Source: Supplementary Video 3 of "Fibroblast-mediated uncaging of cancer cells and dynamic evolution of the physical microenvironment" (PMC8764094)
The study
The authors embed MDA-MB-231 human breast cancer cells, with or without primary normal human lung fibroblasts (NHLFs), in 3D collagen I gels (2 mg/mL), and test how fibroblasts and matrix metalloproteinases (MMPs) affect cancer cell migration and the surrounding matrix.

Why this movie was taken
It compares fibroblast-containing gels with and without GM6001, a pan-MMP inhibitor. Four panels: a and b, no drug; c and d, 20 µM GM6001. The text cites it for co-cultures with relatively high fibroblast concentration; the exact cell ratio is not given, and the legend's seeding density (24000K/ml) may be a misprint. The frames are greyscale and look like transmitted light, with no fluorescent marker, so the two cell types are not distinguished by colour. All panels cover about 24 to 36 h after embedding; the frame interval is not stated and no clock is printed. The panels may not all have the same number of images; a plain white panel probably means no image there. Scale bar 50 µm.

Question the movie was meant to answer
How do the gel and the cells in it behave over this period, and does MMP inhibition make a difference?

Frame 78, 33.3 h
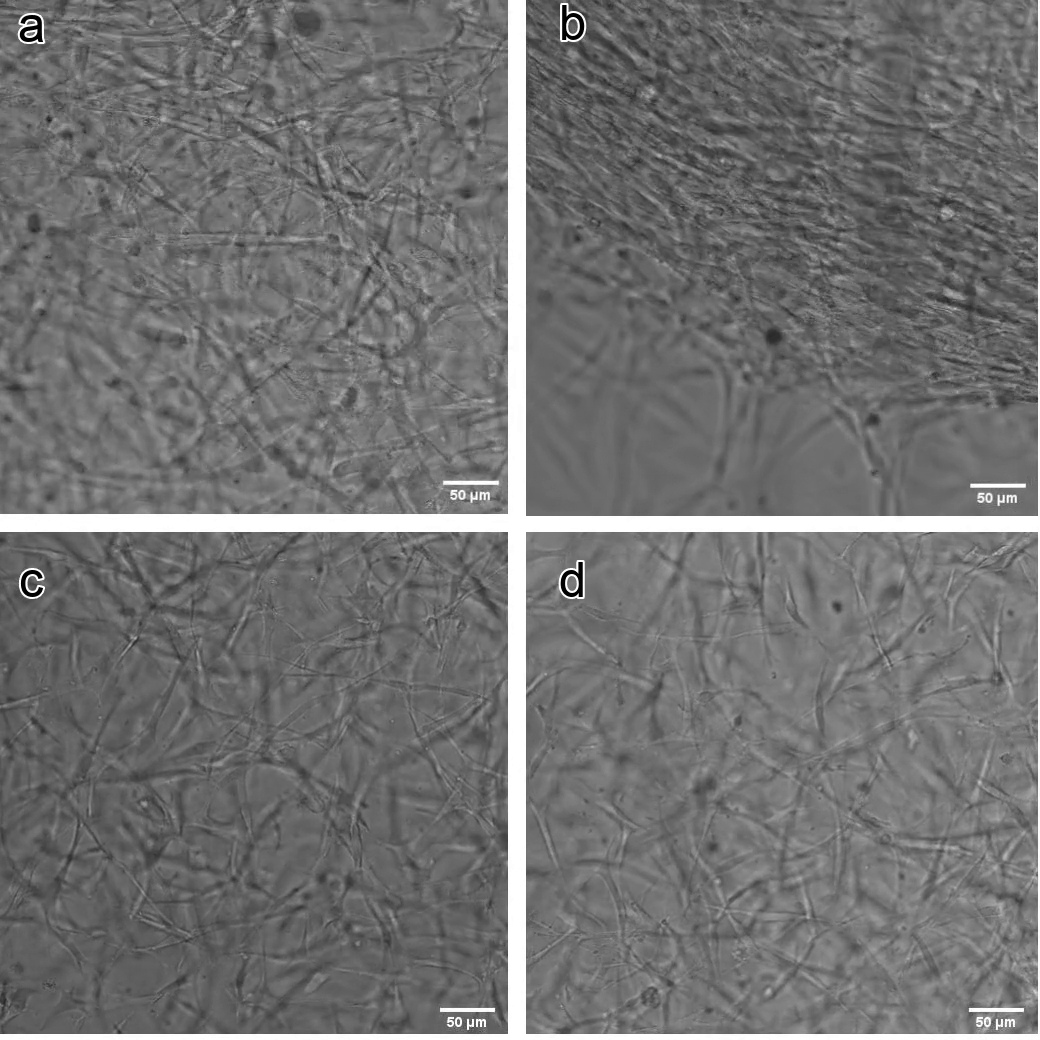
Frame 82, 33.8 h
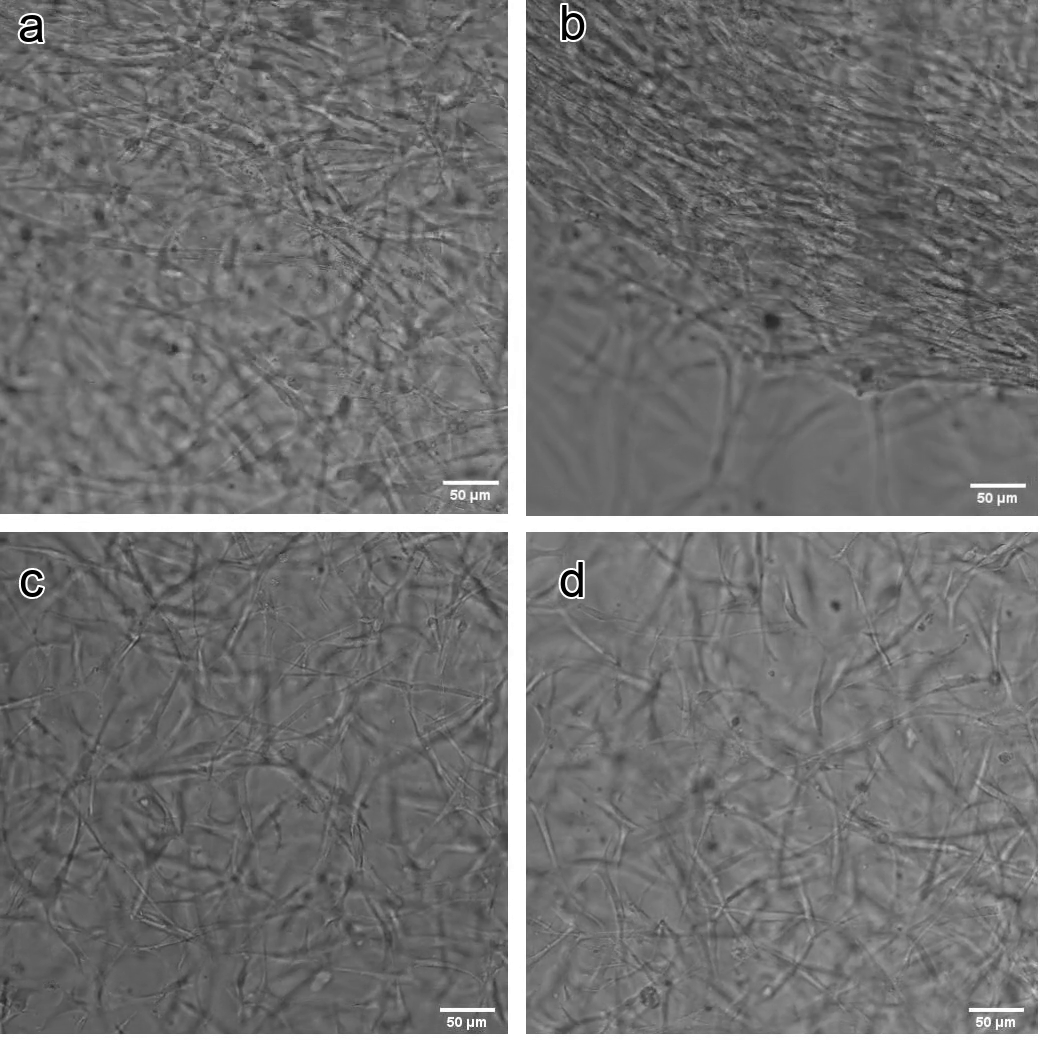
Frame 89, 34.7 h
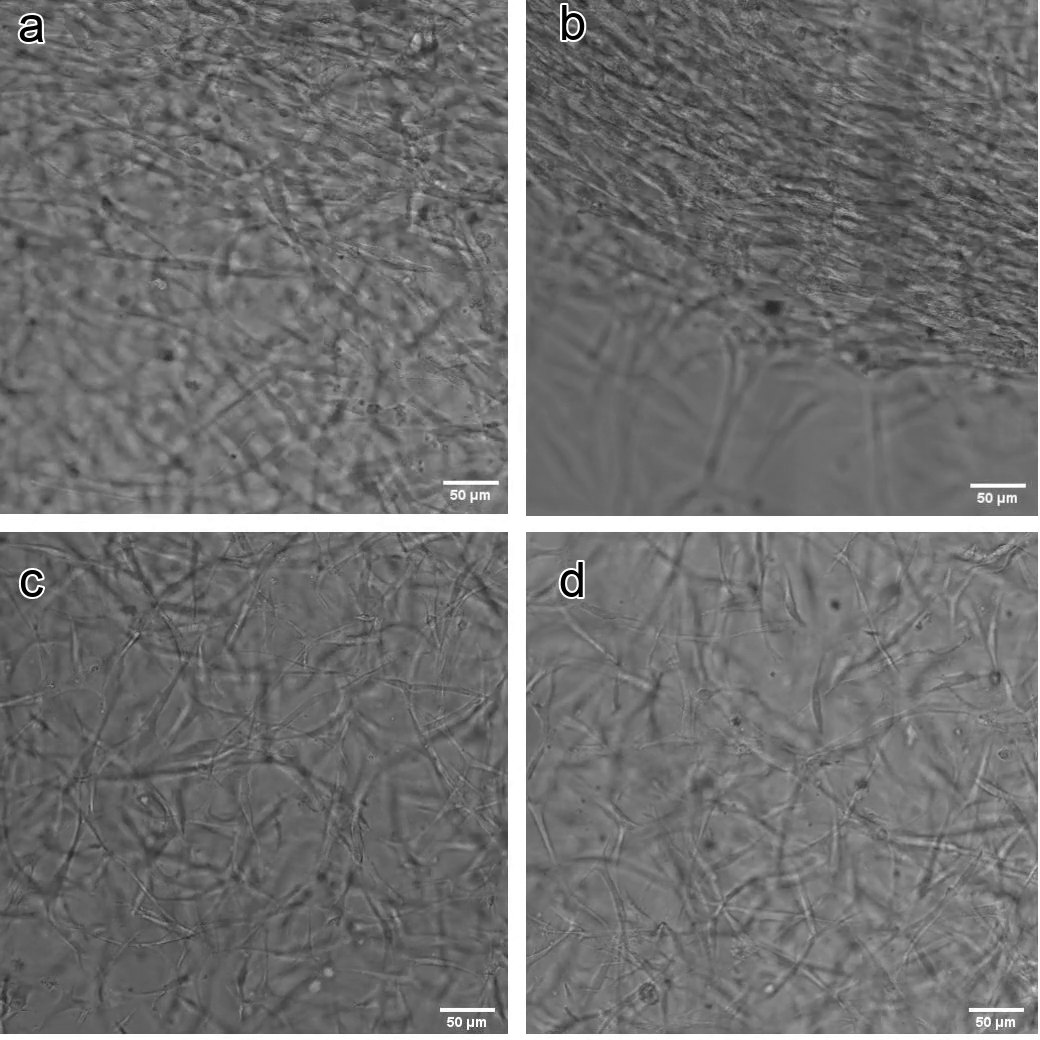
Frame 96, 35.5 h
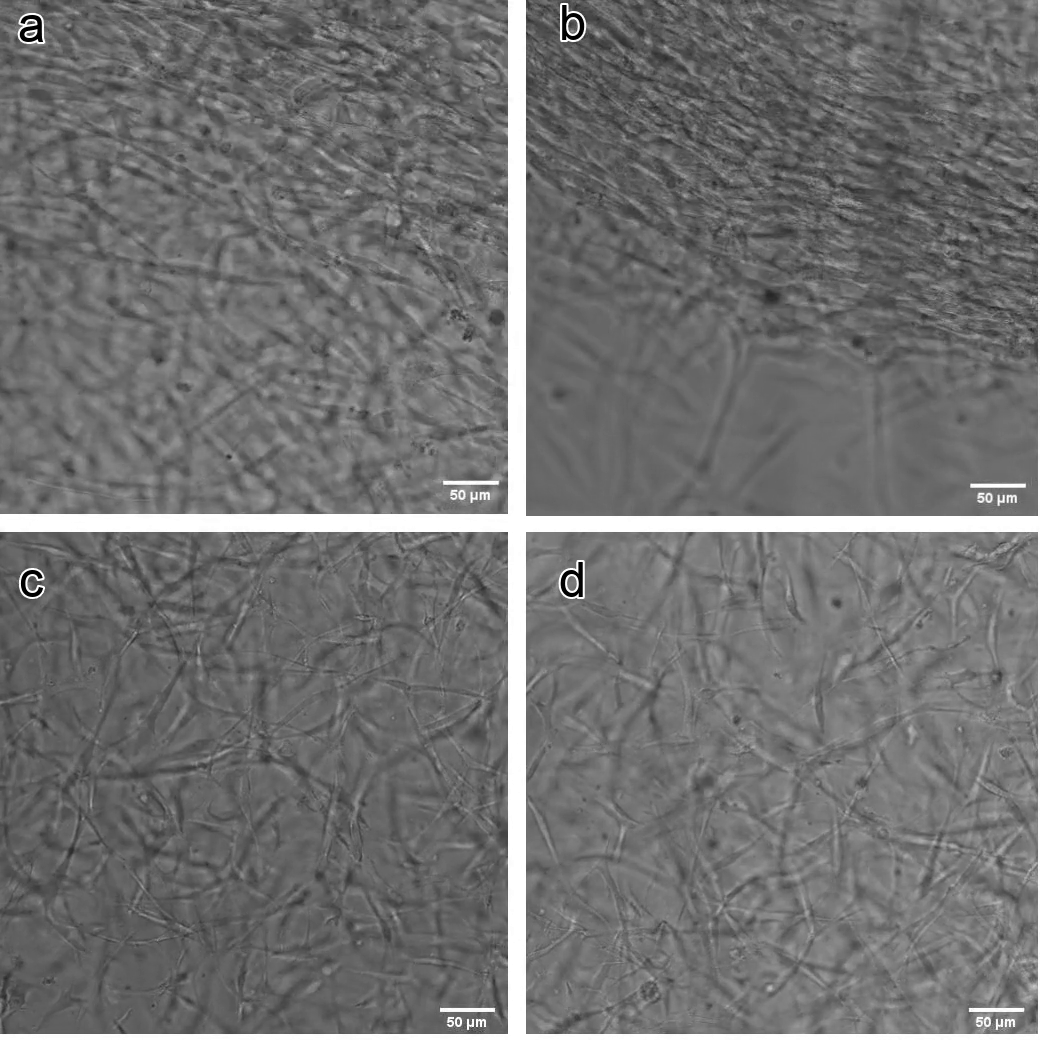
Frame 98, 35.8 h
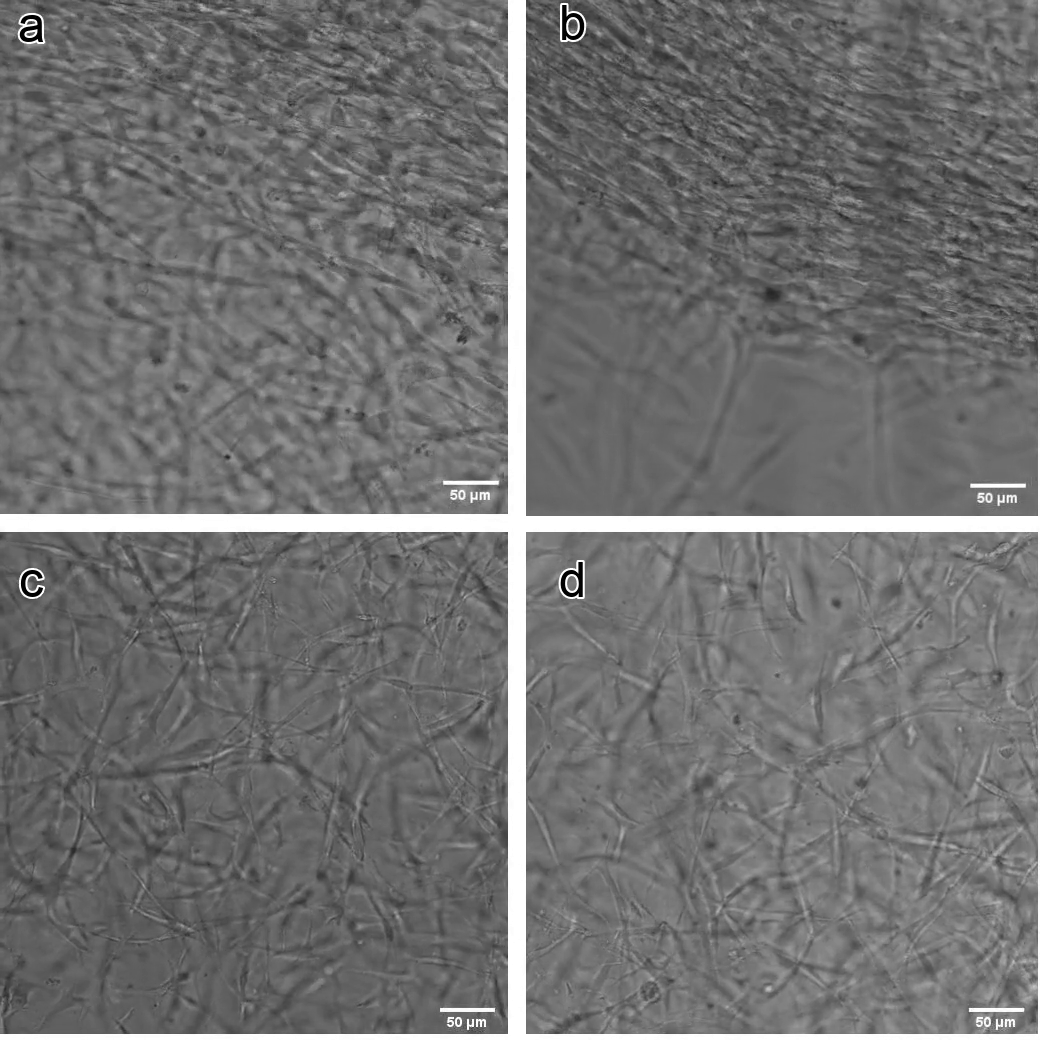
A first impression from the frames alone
The bulk gel surges briefly when the outlying knot is released, so the tether probably carried real load. Seen: while the knot jumps to the margin (33.3 to 33.8 h), the dark body well inside the gel also speeds up. It advances roughly 12 to 15 µm in half an hour, against about 18 µm in the 1.2 h before, stays somewhat fast until about 34.2 h, then returns to a creep. Inference: the strand was resisting contraction of tissue far from its attachment, and its loss redistributed tension over a viscoelastic timescale of under about an hour. If so, a few tethers set part of the late creep rate.

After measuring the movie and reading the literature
Snapped edge strand lets the gel lurch briefly
In the one event seen, when a knot of strands at the edge of a shrinking, fibroblast-filled collagen gel let go, the gel out to at least 300 µm moved about twice as fast for roughly 15 to 30 minutes and then went back to its slow creep, as if the strands had been carrying tension.

This is one release in one gel, and no strand was cut or drug-relaxed, so cause is inferred. In panel b, a gel without MMP inhibitor peels back and then creeps upward, leaving strands from its edge. A dark knot sits where strands meet. Between frames 78 and 80, consecutive real images, the knot jumps 32 µm to the margin and the strand below it shrinks to a stub, gone by frame 82.

The surge is real. The dark body moved 2.88 ± 0.52 µm per image beforehand, then 8.0 and 6.0 µm, then fell back. It lies near the margin, so I mapped the whole gel. Every distance band from 50 to 380 µm moved 1.8 to 2.2 times its baseline, then 1.2 to 1.4 times, then near baseline. It is 1 of 35 intervals from frame 37 on (z = -6.6; next -2.7).

A doubling is what a missed time point would give. But the extra motion centres at the knot (x 345, range 330-360; knot 348), not where ordinary contraction centres (x 450, 435-480). Distance from the knot explains it better than scaled ordinary contraction (R2 0.91 against 0.68), and the centre returns over the next few intervals. It falls from 4.4 to 0.8 µm with distance. Drug panels c and d change by a normal one-image amount.

Evidence that counts against me: panel a also has its fastest interval here, though as a block shift without extra internal strain. The clear zone of b, tried as a clock, was raised. One earlier interval without a snap centred at x 360. Fainter neighbouring strands change too, so I credit the knot's strands together and not a single one.

The best reading is that these strands carried load and that their loss let a pre-tensioned gel recoil, mostly within 15 to 30 min if images are 13 min apart. The knot, but not the bulk, was faster one image earlier. Which came first within the interval, and whether passive relaxation or cell shortening did the work, is untested. The first reader's last step, that tethers set the late creep rate, is not supported: the gel resumed about its former speed.

The source paper reports collapse and discusses tearing, not this event. Release recoil of anchored fibroblast gels is known, with a fast phase within about 10 min. What remains is a spontaneous, local, mapped case, seen once.

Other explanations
Missed time point or longer interval: predicts a doubled ordinary pattern. It mimics the size (best scale 1.03 extra) but fits worse than distance from the knot (R2 0.68 against 0.91); the knot rises about fourfold and the next interval stays fast. Panels c and d decorrelate by 0.024 and 0.016, their usual one-image level, against two-image means of 0.041 and 0.037; this applies to b only if they share a clock. The clear zone of b, meant as an internal clock, was raised (0.036 and 0.032 against about 0.02), which counts against me but includes tether retraction. About 0.05.
Whole-gel event elsewhere: panel a's fastest interval is the same one (7.2 px), about 1 in 24 by chance. Against: a's internal strain is not raised (1.4 against about 2.2), its image correlation falls to 0.61, a and b otherwise do not correlate (Spearman 0.10), and a distant pull should not centre on the knot. Whether a and b share a gel is unknown. About 0.1.
Active fibroblast pull that broke the strand: order not resolved, no test possible. About 0.1.
Stage jump: a shift cannot give a graded field; the centre is the same with and without jitter subtraction. Under 0.02.

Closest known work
PMC6650198 (opened) is the nearest: anchored fibroblast collagen matrices released by hand recoil within about 10 min and then shrink slowly. Same: stored tension shown by release and a fast-then-slow course. Differs: whole-matrix release and area only. Left as new: spontaneous loss of a marginal anchorage and a local map of the motion, n = 1. Not opened, abstract openings only: PMC6498124 (tension stored in matrix fibrils) and PMC9911700 (light-driven local contraction in fibroblast-collagen microtissues).

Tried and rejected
Duplicate-frame timing (surge survives on distinct images); stage jitter; skipped time point tested by lag-1 against lag-2 decorrelation in c and d, and by fitting scaled ordinary contraction to the excess; clear-zone clock in b (inconclusive, raised); correlation of a and b rates; scan for other surges in frames 37-100 (none below z = -2.7; the early fast peel before frame 37 was not part of the map). Grid points beside the knot lost correlation in the snap interval and dropped out, and one mismatched point was removed by hand in a check.

